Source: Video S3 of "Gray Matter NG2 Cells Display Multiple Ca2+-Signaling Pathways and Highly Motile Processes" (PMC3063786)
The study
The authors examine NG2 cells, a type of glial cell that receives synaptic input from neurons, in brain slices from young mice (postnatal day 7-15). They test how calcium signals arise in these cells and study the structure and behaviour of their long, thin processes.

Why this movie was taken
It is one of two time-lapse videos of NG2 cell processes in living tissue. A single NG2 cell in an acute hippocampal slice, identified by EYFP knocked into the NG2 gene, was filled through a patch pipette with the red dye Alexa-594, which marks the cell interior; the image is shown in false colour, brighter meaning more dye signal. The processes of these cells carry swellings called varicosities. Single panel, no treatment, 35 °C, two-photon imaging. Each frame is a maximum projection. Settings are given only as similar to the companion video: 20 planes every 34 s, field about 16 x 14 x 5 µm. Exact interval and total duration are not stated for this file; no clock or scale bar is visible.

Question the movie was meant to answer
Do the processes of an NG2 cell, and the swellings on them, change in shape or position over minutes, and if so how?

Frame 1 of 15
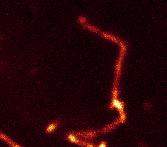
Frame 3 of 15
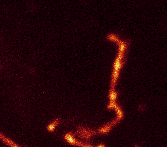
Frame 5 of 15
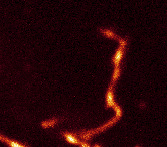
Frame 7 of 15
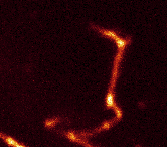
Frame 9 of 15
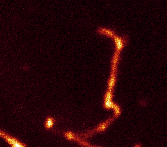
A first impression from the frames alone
Tip regrowth may be refilling of a collapsed, retained tube or a thin filopodium-like leader, not new growth. The tip shortens along its own path in frames 1-3. From frames 5-7 a very faint tapered thread extends in nearly the same direction ahead of a brighter swelling, and dye then fills the segment (7-8). A cytosolic dye cannot show a tube whose volume is below detection. Inference: either a thin protrusion leads and cytoplasm follows, or a membrane tether left by the first withdrawal is reinflated. If so, dye-based tip length overstates true retraction and regrowth, and contacts along the path could survive an apparent withdrawal.

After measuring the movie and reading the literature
Thin dim tip leads; retained tube not shown
In one glial process, a tip that had pulled back re-extended roughly parallel to its old route with a thin dim front that later brightened, but no consistent trace had been left on the old route, so a hidden retained tube remains possible and untested.

The test that would decide this, a membrane label during retraction, cannot be run on these data; nor can single planes be inspected. What follows is one re-extending process in Video S3 and one extension in Video S2.

Seen: the segment beyond the bend shortens from 4.37 to 1.41 µm in frames 1-3 and re-extends to 3.06 µm by frame 7. Its front in frames 5-7 is dim, about 40-60 red units against 96-153 in the original segment, and in most places just as narrow. This is well above noise, though not 'very faint'. Signal beyond the bend then nearly doubles between frames 6 and 7, after signal has left the shaft and gathered at the bend. Video S2 also shows a dim new stretch in frame 14 that brightens in frame 15.

Against a strict order of leader then fill: it appears in 2 of 3 extension events. In S3 frames 9-10 length and signal rise together. Even in the main event they rise together from 3 to 4 and from 6 to 7, and signal does not rise from 7 to 8 as the first reader wrote. In S2 brightening coincides with tip shortening.

The retained tube is shown in 0 of 1 retraction-and-regrowth events. On the vacated path the mean profile is 23.6-26.0 over frames 2-6, where frame 1 peaks at 125.6. An injected thread of 10% of the original display signal would have been detected; 5% is marginal. Frames 2 and 3 score slightly above null and frame 5 has a small bump on the path, but no consistent line appears. The regrown tip has a similar angle and lies 0.2-0.4 µm from the old path, about the drift uncertainty. That fits reuse of a tube, a fixed tissue corridor, or new growth. A tube well below the detection limit cannot be excluded.

Depth is a live rival: another arm fades over the movie and the frame 7 tip is blurred, although most of the front is sharp and the authors report checking planes for drift.

The best reading, about 60% likely, is ordinary re-extension of a thin tip with cytoplasm arriving behind. Actin drive and a causal role for the varicosity are inferred. The paper reports retraction, elongation and varicosity travel, and Fig. 10D shows the taper without comment. Regrowth along retraction fibers is already named as a fate of neurites (PMC3705140). What is left as new is the NG2 setting, with the tube itself untested.

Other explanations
1) Retained collapsed tube or tether, re-inflated: about 12%. Required test (membrane label during retraction) cannot be run. FOR: similar angle (147 and 145-148 degrees) and near-parallel path within 0.2-0.4 µm; marginal scores in frames 2 and 3 and a small on-path bump in frame 5. AGAINST: the bumps are at or below about the 5% injection level and no more consistent than an off-path bump; old length not regained; the tip points elsewhere (106-125 degrees) after the second withdrawal, though angles of such short stubs are imprecise. A tube much thinner than the original would be missed; injection into the projection is optimistic. A fixed corridor in the tissue would equally explain the direction.
2) Depth: tip tilting, leaving the 5 µm stack, or moving during a stack: about 15%. Required test (single planes) cannot be run. FOR: the lower arm fades; 0.78 µm blur at the frame 7 tip. AGAINST: most front widths stay sharp; the authors report checking all planes for drift.
3) Redistribution of a limited cytoplasmic volume without a separate leading structure: about 13%. FOR: shaft signal rises from 39.6k to 73.2k as the tip withdraws in frames 1-3; joint rises in length and signal above. AGAINST: the front is locally dim in frames 5-7.
Noise alone: excluded for the dim front.

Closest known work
Nearest opened: PMC3705140 (passages). NG108-15 growth cones can leave actin-filled membrane retraction fibers, and it names regrowth along neurite remnants (retraction fibers) as one fate. Same idea as the retained-tube reading; differs in cell type (neuronal growth cone) and in showing attached fibers. Left as new: only the NG2-cell setting, and here the tube is not shown.
PMC3063786 (source, opened): same movie; reports elongation, retraction, varicosity travel.
PMC6168249 (opened, passages): fly dendrite actin blobs travel and stall where branches emerge. Similar in a travelling mass linked to outgrowth; differs in label, cell and animal.
PMC3648797 (opened, passages): cultured oligodendrocyte progenitor somata swell before moving; a different structure.
PMC7617726 and PMC10902105: search results only, not opened. PMC3807738: not in the open collection.

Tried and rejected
Vacated-path null in a check rejected: its windows were contaminated by haze or structures and averaged above the test score; replaced by noise resampling with injected threads and perpendicular profiles. Marginal excess in frames 2-3 and the frame 5 bump not accepted as a tether, because no consistent peak appears, but they are reported. Leading-segment flux including the bend replaced by flux beyond the bend. Own claim that filling strictly follows extension narrowed: S3 frames 9-10, 3-4 and 6-7 show joint rises. Residue ahead of the S2 extension in frames 12-13: near background at y 72-80. Speeds not given, since the interval is uncertain.

